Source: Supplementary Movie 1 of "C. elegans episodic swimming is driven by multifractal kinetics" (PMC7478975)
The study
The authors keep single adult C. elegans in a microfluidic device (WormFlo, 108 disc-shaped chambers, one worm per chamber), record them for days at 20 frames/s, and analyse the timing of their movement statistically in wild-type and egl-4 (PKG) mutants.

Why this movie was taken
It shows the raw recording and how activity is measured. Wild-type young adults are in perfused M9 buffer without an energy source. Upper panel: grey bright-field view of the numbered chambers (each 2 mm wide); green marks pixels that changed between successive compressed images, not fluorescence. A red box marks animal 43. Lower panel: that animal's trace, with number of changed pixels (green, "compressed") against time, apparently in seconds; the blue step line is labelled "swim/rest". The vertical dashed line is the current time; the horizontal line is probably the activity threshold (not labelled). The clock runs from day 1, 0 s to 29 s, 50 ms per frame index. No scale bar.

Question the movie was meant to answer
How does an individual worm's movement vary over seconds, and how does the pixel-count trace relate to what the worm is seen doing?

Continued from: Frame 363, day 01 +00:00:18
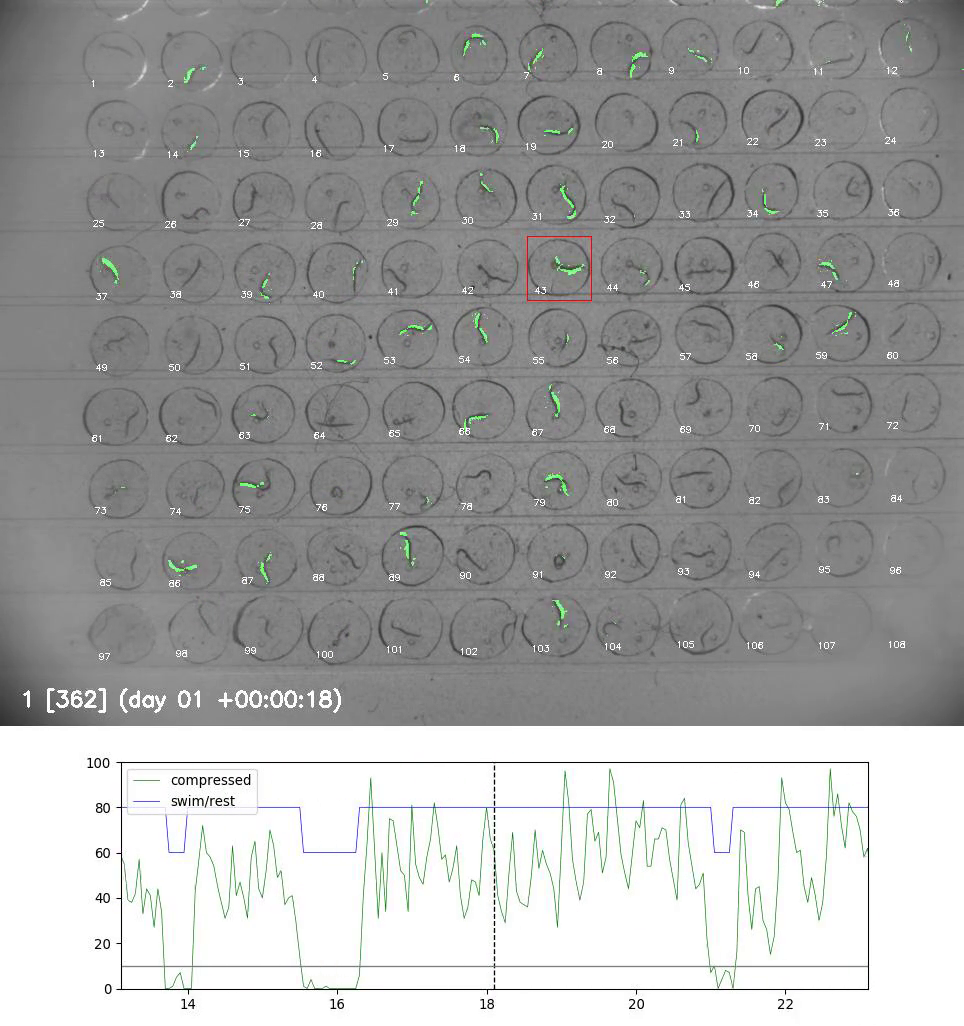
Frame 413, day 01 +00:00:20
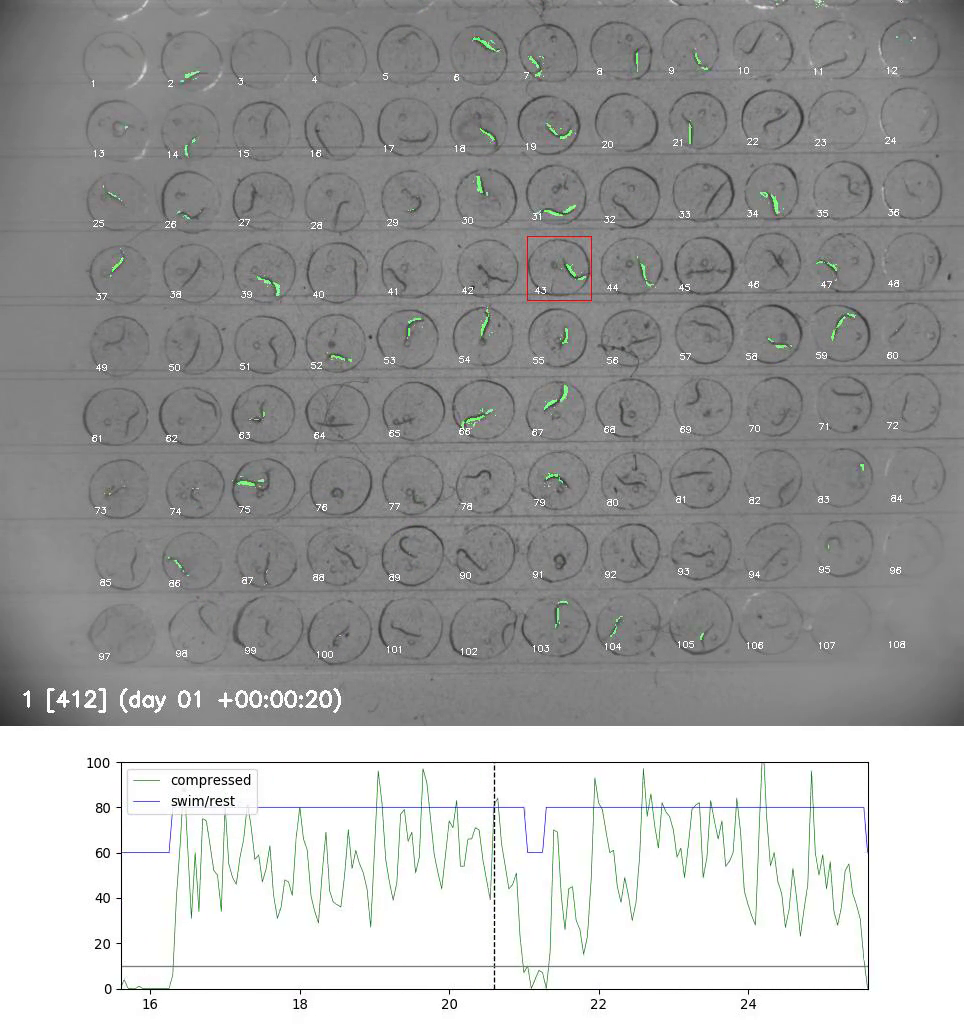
Worm 43's circuits keep the bout going and strengthen it: after peaks of about 70 or less from 18.2 s, its count jumps from about 27 to 96 within roughly 0.1 s near 19 s, then reaches 97 at 19.65 s and 84 near 20.6 s. Its posture comes round about every 0.65 s and count peaks recur near 0.3 s, close to the cycle before the increase, so deeper bends explain the extra vigour better than a faster rhythm, although turning could contribute. The plotted rest begins only about 0.4 s after the last peak, so strong swimming can precede a stop, again arguing against gradual fatigue.

Neighbours show both transitions. Worm 89 bends until nearly 20 s, then holds a hooked posture. Worm 104, curled and almost still for about a second, first moves a small part of its body near 19.4 s and much more of it by 20.2 s, suggesting that restarts can be gradual, unlike 43's. Worm 29 coils and rests from about 18.5 to 19.2 s, uncoils and bends for about a second, then coils again with only slight movement. Worm 103 continues bending, while 88, 90 and 101 remain at rest.

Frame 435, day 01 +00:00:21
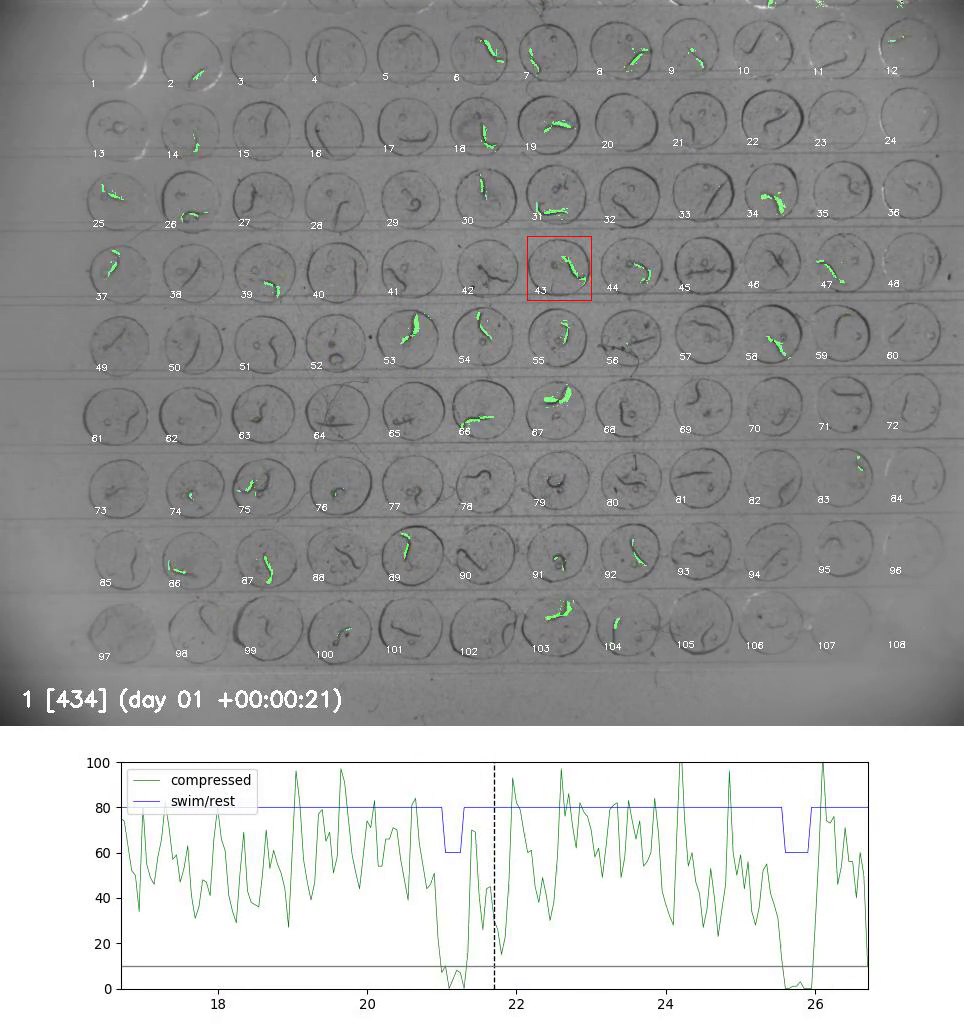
Worm 43's circuits withhold its swimming rhythm again, but for only about 0.25 s. After a last peak of 84, its count falls to about 50 by 20.9 s, then drops below threshold near 21 s. The worm holds a curved posture apart from a small movement of about eight changed pixels, still scored as rest. It restarts within about 0.1 s to a count of 70, then falters to 26–45. A low of about 15 is plotted just ahead, so an abrupt release need not give full vigour at once. This pause stands alone: the next is plotted at 25.6 s, which weakens my suggestion that pauses come in pairs.

Worm 89 resumes bending at about 21 s, ending a rest of roughly a second. Worm 92, at rest in a curve until now, begins to move at both ends of its body; one such movement does not show that a swimming rhythm has started. Worms 52 and 79 go from bending to still coils, 21, resting since about 17 s, only twitches, and 91 moves briefly. Worms 88, 90 and 101 remain at rest.

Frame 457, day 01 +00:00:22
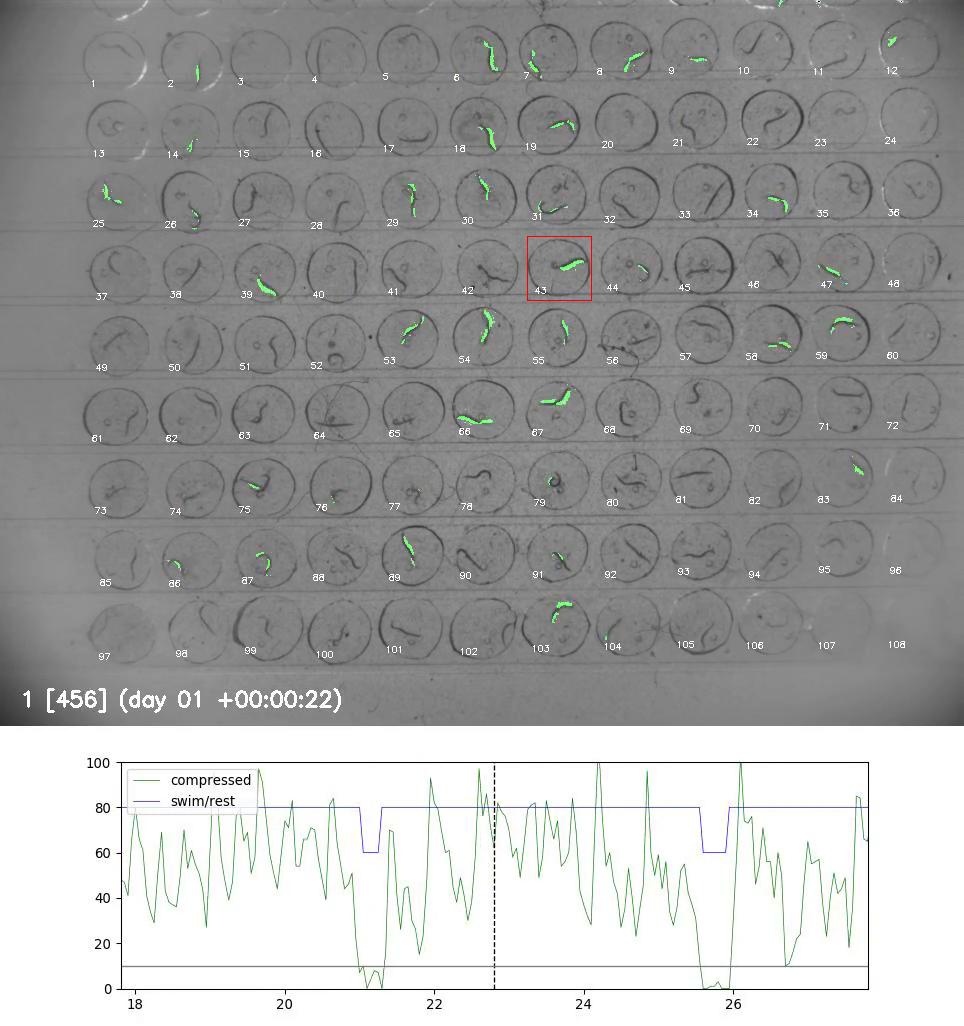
Worm 43's circuits bring swimming back to full vigour in stages. After the restart near 21.3 s its count falters to about 15 at 21.8 s, just clearing the threshold and so still scored as swimming, then leaps to 93 within about 0.15 s. It sags again to about 30 near 22.5 s before reaching 97 at 22.6 s. Motor drive was probably nearly withheld a second time and then released, although a slow bend reversal could also cause so brief a low. A binary swim/rest score hides this near-stop. The active part of the body also changes orientation, and postures do not come round regularly here as they did before the rest, so turning probably contributes to the peaks.

Worm 92 straightens its body within about 0.35 s and is still again from about 22 s, so it changed posture once without starting to swim. Worm 104 pauses for about 0.1 s near 21.9 s and bends on, 59 bends throughout, coiled 29 extends and moves again, and 37 is now still. Worms 88, 90 and 101 remain at rest.

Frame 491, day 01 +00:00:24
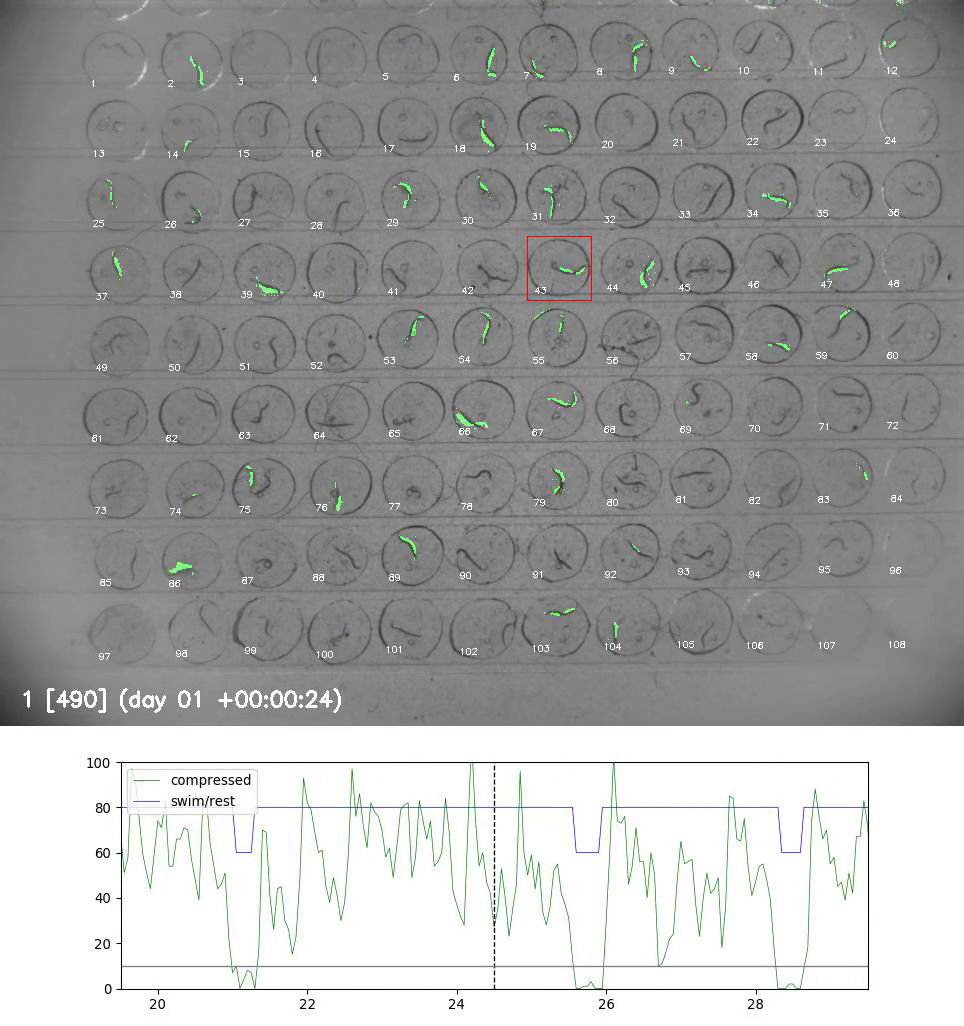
Worm 43's circuits keep the swimming rhythm running, first at steady high output and then in surges. From 22.8 to 23.9 s its count stays between about 48 and 84, so some part of the body is always bending quickly. It then dips to about 28 near 24.1 s, leaps to at least 100 (the plot's ceiling) by 24.2 s, and falls back to about 28 at 24.5 s. Overlapping bends along the body would keep the output steady, whereas segments slowing and accelerating together would give deep swings; turning could add to both. Its posture again comes round about every 0.6 s. The dips stay above threshold and are scored as swimming. The next rest is plotted at 25.6 s, making this bout about 4.3 s.

Worm 76, coiled and mostly still since about 18 s, has uncoiled and now bends steadily, showing that a rest of several seconds can end in renewed swimming. Worm 92 makes another single movement near 23.9 s and is still again by 24 s. Worm 89 slows for under a second from about 23.4 s and then bends again; 37 restarts, 79 opens from its coil, 91 stops at about 23.7 s, and 87 ends in a still coil. Worms 88, 90 and 101 remain at rest.

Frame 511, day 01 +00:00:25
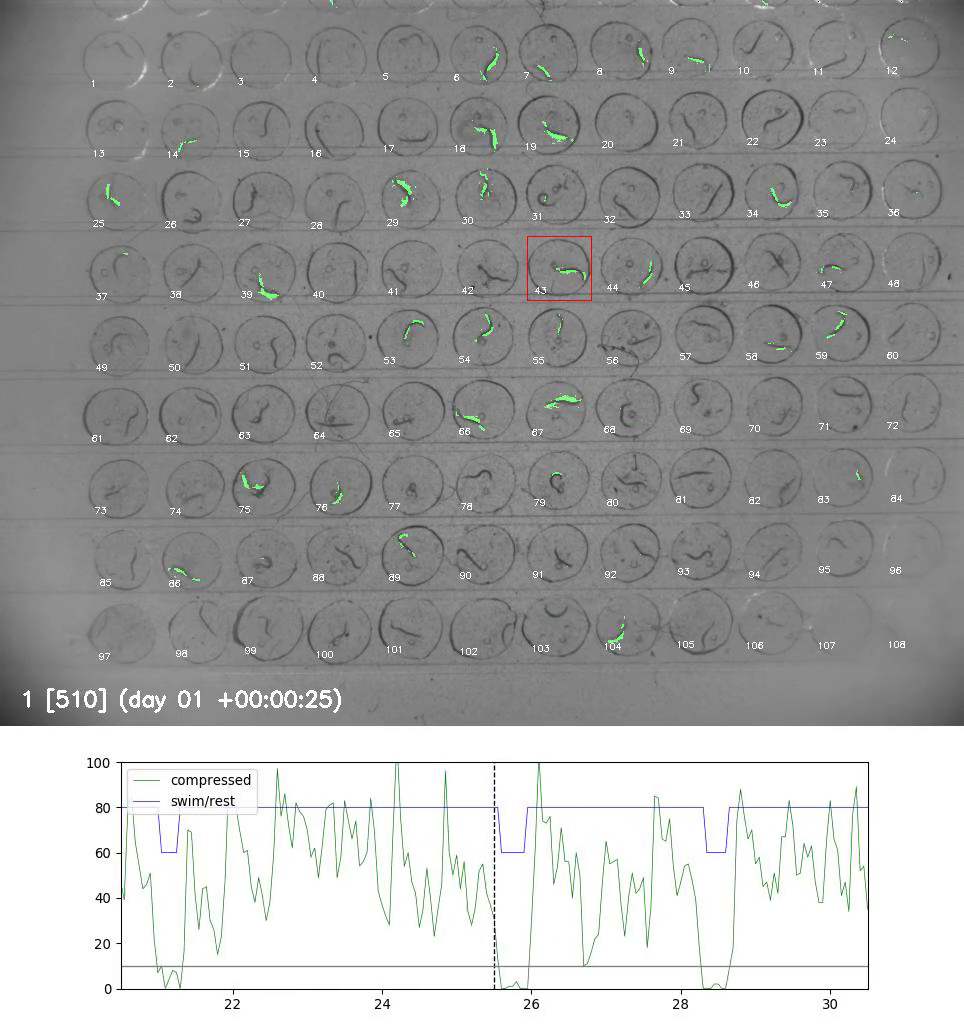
Worm 43's circuits are still driving its swimming rhythm, but at the very end of the bout. Its count swings from about 23 up to 96 near 24.85 s, then stays around 28–60, and at 25.5 s much of the body is still bending with a count near 32. The trace drops to zero within the next 0.1 s, for a rest of about 0.35 s, followed by a peak near 100. The bout thus ends after a mild decline, as at 15.5 s, but equally low counts earlier in this bout did not lead to a stop. Weakening drive is therefore a poor predictor of a pause, which again suggests a sudden switch upstream of the motor neurons.

Worm 89 shows a similar brief pause: it bends until about 24.85 s, holds a hairpin from 25.0 to 25.35 s, then moves again by 25.5 s. Worm 103 swims until at least 25.35 s and is now motionless in a C-shaped bend, a reversal or a new pause. Worm 2 has stopped, 91 stirs briefly, and 88, 90 and 101 remain at rest.

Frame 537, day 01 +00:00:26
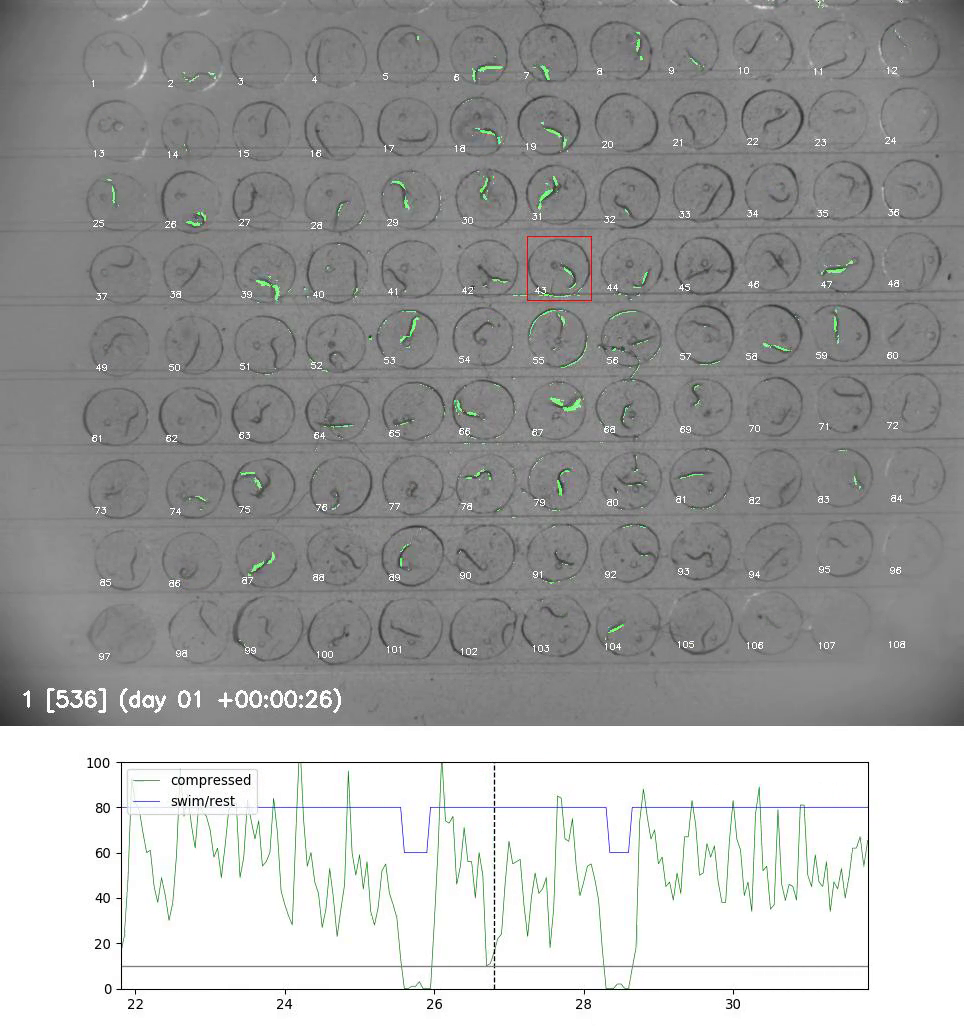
Worm 43's circuits stop the rhythm for about 0.35 s, release it at full strength, then almost stop it again. Its count stays at 0–3 until about 25.95 s, reaches at least 100 by 26.1 s, then declines unevenly to 40–60 and drops to about 10 at 26.7 s. That near-stop just reaches the threshold line without being scored as rest. It resembles the low at 21.8 s and could be a momentary loss of drive or a stroke reversal. Pauses and slow bends may therefore grade into each other, although the score divides them.

Worm 103 moves again at about 25.75 s after roughly 0.35 s of stillness, but soon fades to slight movement. Worm 87 builds from slight movement to bending much of its body over about half a second, a graded start; 31 resumes strongly after a short pause, 54 weakens, and 86 curls up and stops from about 26.2 s. Chamber walls register change from about 26.55 s, so the marks on 56, 64, 65 and 81 probably come from a slight shift of the image or device. Coiled 26 starts writhing just then, and 78, still in the same curve since the start, is marked too. If the device itself shook, touch-sensitive neurons could have roused 26, but the timing may be chance. Worms 88, 90 and 101 remain at rest.

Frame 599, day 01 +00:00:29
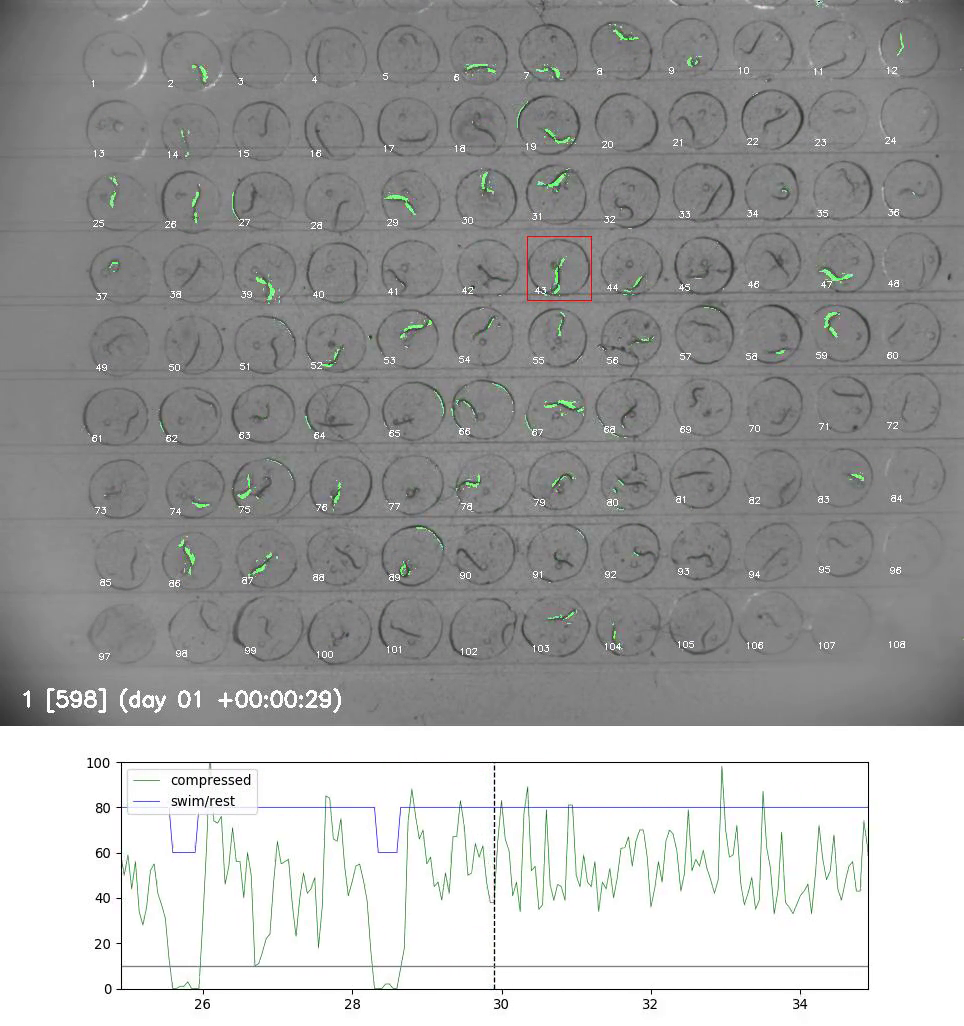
Worm 43's circuits recover from the near-stop, then withhold the rhythm once more and release it. Its count climbs from about 10 to 65 by 27.0 s and swings between about 18 and 85. It then falls from about 55 to zero within 0.2 s, ending a bout of about 2.3 s. The worm holds a curve for roughly 0.35 s with a count of 0–2, then regains 88 by 28.8 s. The plotted trace shows no further rest before 34.9 s. Across 30 s, its seven rests total under 3 s while bouts range from about 1 to 10 s, again suggesting an upstream switch with variable timing.

Worm 78 ends the longest rest seen to finish here: after holding one curved posture for almost 27 s it begins bending at about 26.8–27 s and swims to the end, so long stillness need not mean poor health. Its start falls within the spell of wall changes, so a mechanical trigger is possible. Worm 86 leaves its curl at about 28.2 s and moves most of its body within about 0.3 s; 103 takes about 0.4 s; 54 rests from about 28 to 29.3 s. Worms 88, 90 and 101 have now rested for about 30 s, which cannot show whether their rest is sleep, other quiescence or poor health.

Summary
Each isolated worm uses its own neuromuscular circuits to swim by body bending, drawing on stored reserves in M9. Worm 43 paused at about 1.7 and 2.8 s, then swam from 3.3 to 13.7 s with varying vigour. It paused again near 13.8, 15.5, 21.0, 25.6 and 28.3 s. These seven rests lasted about 0.25–0.75 s, under 3 s in all, separated by bouts of about 1–10 s. During most bouts its posture came round every 0.6–0.7 s, whether its count was low or high, so vigour probably varied through bend depth or turning more than through rhythm. Its count recovered within about 0.1–0.25 s after each rest. Exhaustion is therefore an unlikely cause of the pauses; a switch upstream of the motor neurons probably withholds the rhythm, though no neurons were recorded. A little under 40 animals were moving at both 0 and 12.9 s, roughly 30 of them the same, and worms started and stopped on individual schedules. Worm 68 stopped swimming near 6 s and 98 near 17 s without resuming, whereas 78 began swimming after almost 27 s of stillness. Worms 88, 90 and 101 kept their postures for 30 s, while 91, 92 and 100 moved only briefly. Chamber-wall changes at about 6.6–8.6 and 26.5–27.6 s make small counts then uncertain.

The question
The movie answers this partly: clearly for worm 43 over seconds, but not for longer behaviour or the rules governing it. Its movement alternates between continuous bending of variable strength and brief rests. High counts match bending along much of the body, as at 12.9 and 18.1 s. Near-zero counts match a held curve, as at 15.9 s. The count therefore reports how much body shifts between images, combining bend speed, depth and turning. Peaks tend to come about every 0.3 s, near half the posture cycle, but too irregularly to count strokes one by one. Small movements at 13.9 and about 21.1 s are scored as rest, while near-stops at 21.8 and 26.7 s are scored as swimming. A zero is not proof of immobility: worm 68 slowly changes its resting posture over many seconds with almost no counted change, and in the authors' comparison of compressed with original images (an egl-4 mutant, Movie 5) the compressed count often falls to zero while the original still shows a few changed pixels.

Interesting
First, restarts differ in speed. Worm 43 reaches its usual count in about 0.1–0.25 s, as do 89 and, nearly, 86, whereas 87 and 104 take about half a second or more, moving a small part first. Segments may be recruited progressively, or those animals may have weaker drive. Confidence is moderate for the difference, low for the mechanism. Tracking curvature along the body with motor-neuron calcium imaging would test this.

Second, stopped worms often keep bends or coils: 43 holds a curve, 76 is coiled at 18.1 s and 87 at 24.5 s, and both later move. In other work on agar, activating the RIS neuron stops locomotion while body posture and muscle tone are kept (PMC6736843), so a stop command of that kind would fit. However, passive stiffness or confinement could also hold the shape. The postures are clear, the cause uncertain; RIS and muscle calcium imaging, or optogenetic muscle relaxation, would help.

Third, subsecond pauses coexist with stillness beyond 30 s. These could be distinct states, one broad distribution, or poor health in some animals; 78's late start shows that long stillness can end in swimming. In fed worms in a related device, inactive durations followed a power law from under a second to more than 10 s (PMC9213454), which favours a broad distribution but does not prove one mechanism. Quiescent bouts scored in M9 wells averaged 4.8 minutes, using a cutoff of fewer than two bends in 5 s (PMC2834598), so 43's pauses would not have counted there. Confidence that the durations differ is high. Longer tracking, arousal tests and RIS imaging or silencing would separate these explanations.

